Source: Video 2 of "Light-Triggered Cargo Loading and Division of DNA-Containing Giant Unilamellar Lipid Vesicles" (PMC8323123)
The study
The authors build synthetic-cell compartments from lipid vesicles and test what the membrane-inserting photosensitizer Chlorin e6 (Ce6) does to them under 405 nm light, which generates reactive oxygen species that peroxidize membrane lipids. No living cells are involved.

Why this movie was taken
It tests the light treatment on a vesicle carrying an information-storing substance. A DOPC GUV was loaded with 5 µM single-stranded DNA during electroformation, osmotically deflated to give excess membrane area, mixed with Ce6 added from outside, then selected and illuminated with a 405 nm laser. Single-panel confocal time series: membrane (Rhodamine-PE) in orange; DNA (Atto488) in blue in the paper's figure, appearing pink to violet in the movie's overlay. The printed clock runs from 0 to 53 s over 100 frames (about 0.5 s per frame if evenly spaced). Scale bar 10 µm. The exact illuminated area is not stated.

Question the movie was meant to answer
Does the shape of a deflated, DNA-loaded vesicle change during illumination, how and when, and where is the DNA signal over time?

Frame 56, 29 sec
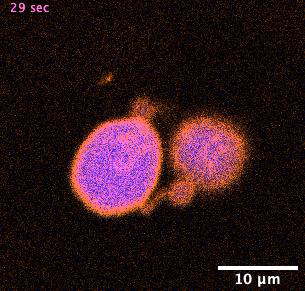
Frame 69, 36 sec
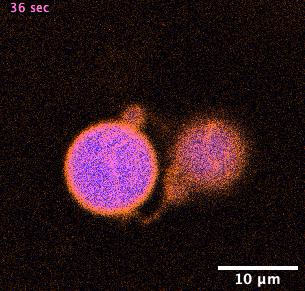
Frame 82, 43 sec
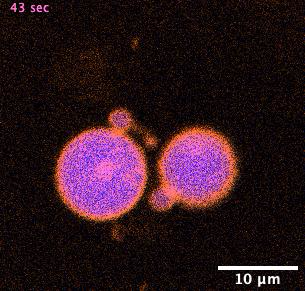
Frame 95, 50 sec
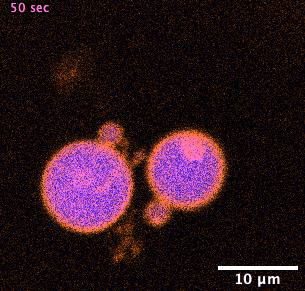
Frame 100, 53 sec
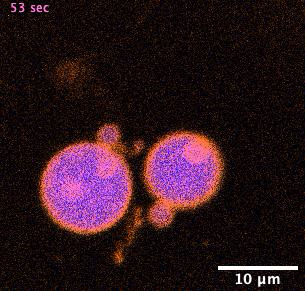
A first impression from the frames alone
Two separate membrane threads may bridge the same two bodies. Seen: at 35 s a curved lower thread joins the larger body toward the smaller body's bud, while a faint upper thread arcs from the larger body's bud toward the smaller body. At 41 s and around 48 s an upper strand again reaches or nearly reaches the smaller body. Inference: pinching one sphere-like vesicle through one neck leaves at most one continuous link. If both threads were continuous, the membrane would hold a handle (a change of topology needing fusion, or a structure present before light). Otherwise at least one is only adhering or passing out of plane. The notes ask whether scission happened but not which of two routes is real.

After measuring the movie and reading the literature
Two membrane strands, perhaps only one true link
As one light-treated lipid bubble splits in two, two thin membrane strands appear in the gap; the lower one grows from the place where the bubble pinched, while the upper one belongs to an outgrowth that at first showed no link to the other half, and whether it ever truly joined cannot be told from a single focal plane.

What cannot be decided comes first: whether either strand is a continuous membrane link. That needs 3D imaging or dye exchange, and the file holds one focal plane of one vesicle.

The lit vesicle constricts at one place and becomes two bodies. Two strands then appear in the gap, and both are real objects. The lower is a curved thread from the larger body's underside to the bud beside the smaller body; its dimmest point stands 28-52 grey levels above halo in 10 of 10 measured frames of 65-75, against -1 to 4 at an empty site. The upper is a beaded thread leaving the bud on top of the larger body.

Their histories differ. The only visible junction, at frames 19-23, later holds a small bud, and a beaded link beside it slides down the larger body to become the lower strand. This looks like the old neck drawn out, although the trace is weak at frames 61-64. The upper bud pinches from the opposite tip at frames 41-43. In 8 of 8 frames 39-46 no path brighter than empty field joins it to the smaller body. From frame 47 the signal between them rises slightly above empty field, and clearly so from frame 56; haze from the blurred smaller body may be part of this.

Whether the upper strand later connects depends on the method. With halo removed it is broken through most of frames 59-73 and bridged in frames 89-97. Without halo removal it appears bridged in 5 of 5 tested frames of 65-71, when the lower thread is also present. The methods agree on a gap only near frames 87-88. The reader's two strands are confirmed; two bridges are not shown and not excluded.

The reader's conditional is sound: two true links would need fusion or a pre-existing handle. I favour its other branch, one residual tether and one protrusion that touches or overlaps (0.75), because the upper began unlinked and outward lipid tubes occur in this preparation: SI Fig. S12 shows them around a DNA-loaded vesicle, and S11 describes buds on tubes without Ce6. The cause of the strands is untested.

The source prints these frames in Figure 4A without remark. It dates fission to 53 s and shows the daughters apart at 350 s, so an earlier tether is compatible. The other movie's dividing vesicle shows no strands in the frames viewed. Necks, tethers and nanotubes are established vesicle behaviour. This is a modest, ordinary detail.

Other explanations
1. Two continuous links, the upper made by fusion of the protrusion's tip, giving a handle. For: raw upper route 46-71 in 5 of 5 tested frames of 65-71 while the lower is present; halo-subtracted 26-88 in 9 of 9 frames 89-97. Against: empty gap in 8 of 8 frames 39-46; gap near frames 87-88; no independent sign of fusion. About 0.05.

2. A handle present before light. Against: one neck seen and an empty gap in frames 39-46. An out-of-plane link and the saturated first frames are untested. About 0.03.

3. The upper strand is the true link and the lower thread is broken or merely adhering. For: lower route weak at 61-64 and 76-96 while upper contact recurs. Against: the upper starts unlinked, and the lower adjoins the neck bud. About 0.10.

4. Neither is a link: fission was complete earlier and both are adhering debris or tubes. For: the daughters end up apart at 350 s (Fig. 4B), and the lower thread fades after frame 76. About 0.07; strand ends not resolved.

Noise alone is rejected for the objects; haze is not rejected for the upper end point.

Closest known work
Nearest opened: PMC8323123 (source). Same vesicle; buds on lipid tubes (S11) and outward tubes on a DNA-loaded vesicle (S12). Left as new: only the description that two strands of different origin share this vesicle's gap.

PMC7021675 (passages opened): closed necks, curvature-driven fission, nanotubes as area reservoirs; no second strand in the passages read.
PMC6096984 (passages opened): light-driven out-buds kept on thin necks; no division or second strand in the passages read.
PMC10784401 (passages opened): theory of spheres joined by closed necks and their fission.
PMC8252472 (passages opened): division of phase-separated vesicles through one neck.
Abstract only: PMC6081385 (inward nanotubes after deflation), PMC3879231 (vesicles joined by nanotubes in made networks).

Eight searches returned no report of two strands between daughters of one dividing vesicle; this covers openly licensed titles and abstracts only.

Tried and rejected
Path values of 120 where disc margins overlapped a narrow gap were discarded. The bead tracker locked on the upper bud and, after masking, still jumped, so bead co-motion is not used. A lower-route measure that mixed bud contact with the thread was replaced. The frame 71 colour box missed the thread (mean red 38) and is unused. My first claim that the upper gap was empty to frame 55 rested on the shortest line only, which itself rose above background at frames 47-48; the all-path test narrowed it to frames 39-46. My first claim that upper contact clearly opens at frames 98-100 is dropped: the raw test at 98 and 100 disagrees. DNA exchange is uninformative: both daughters inherit one lumen and bleach together.

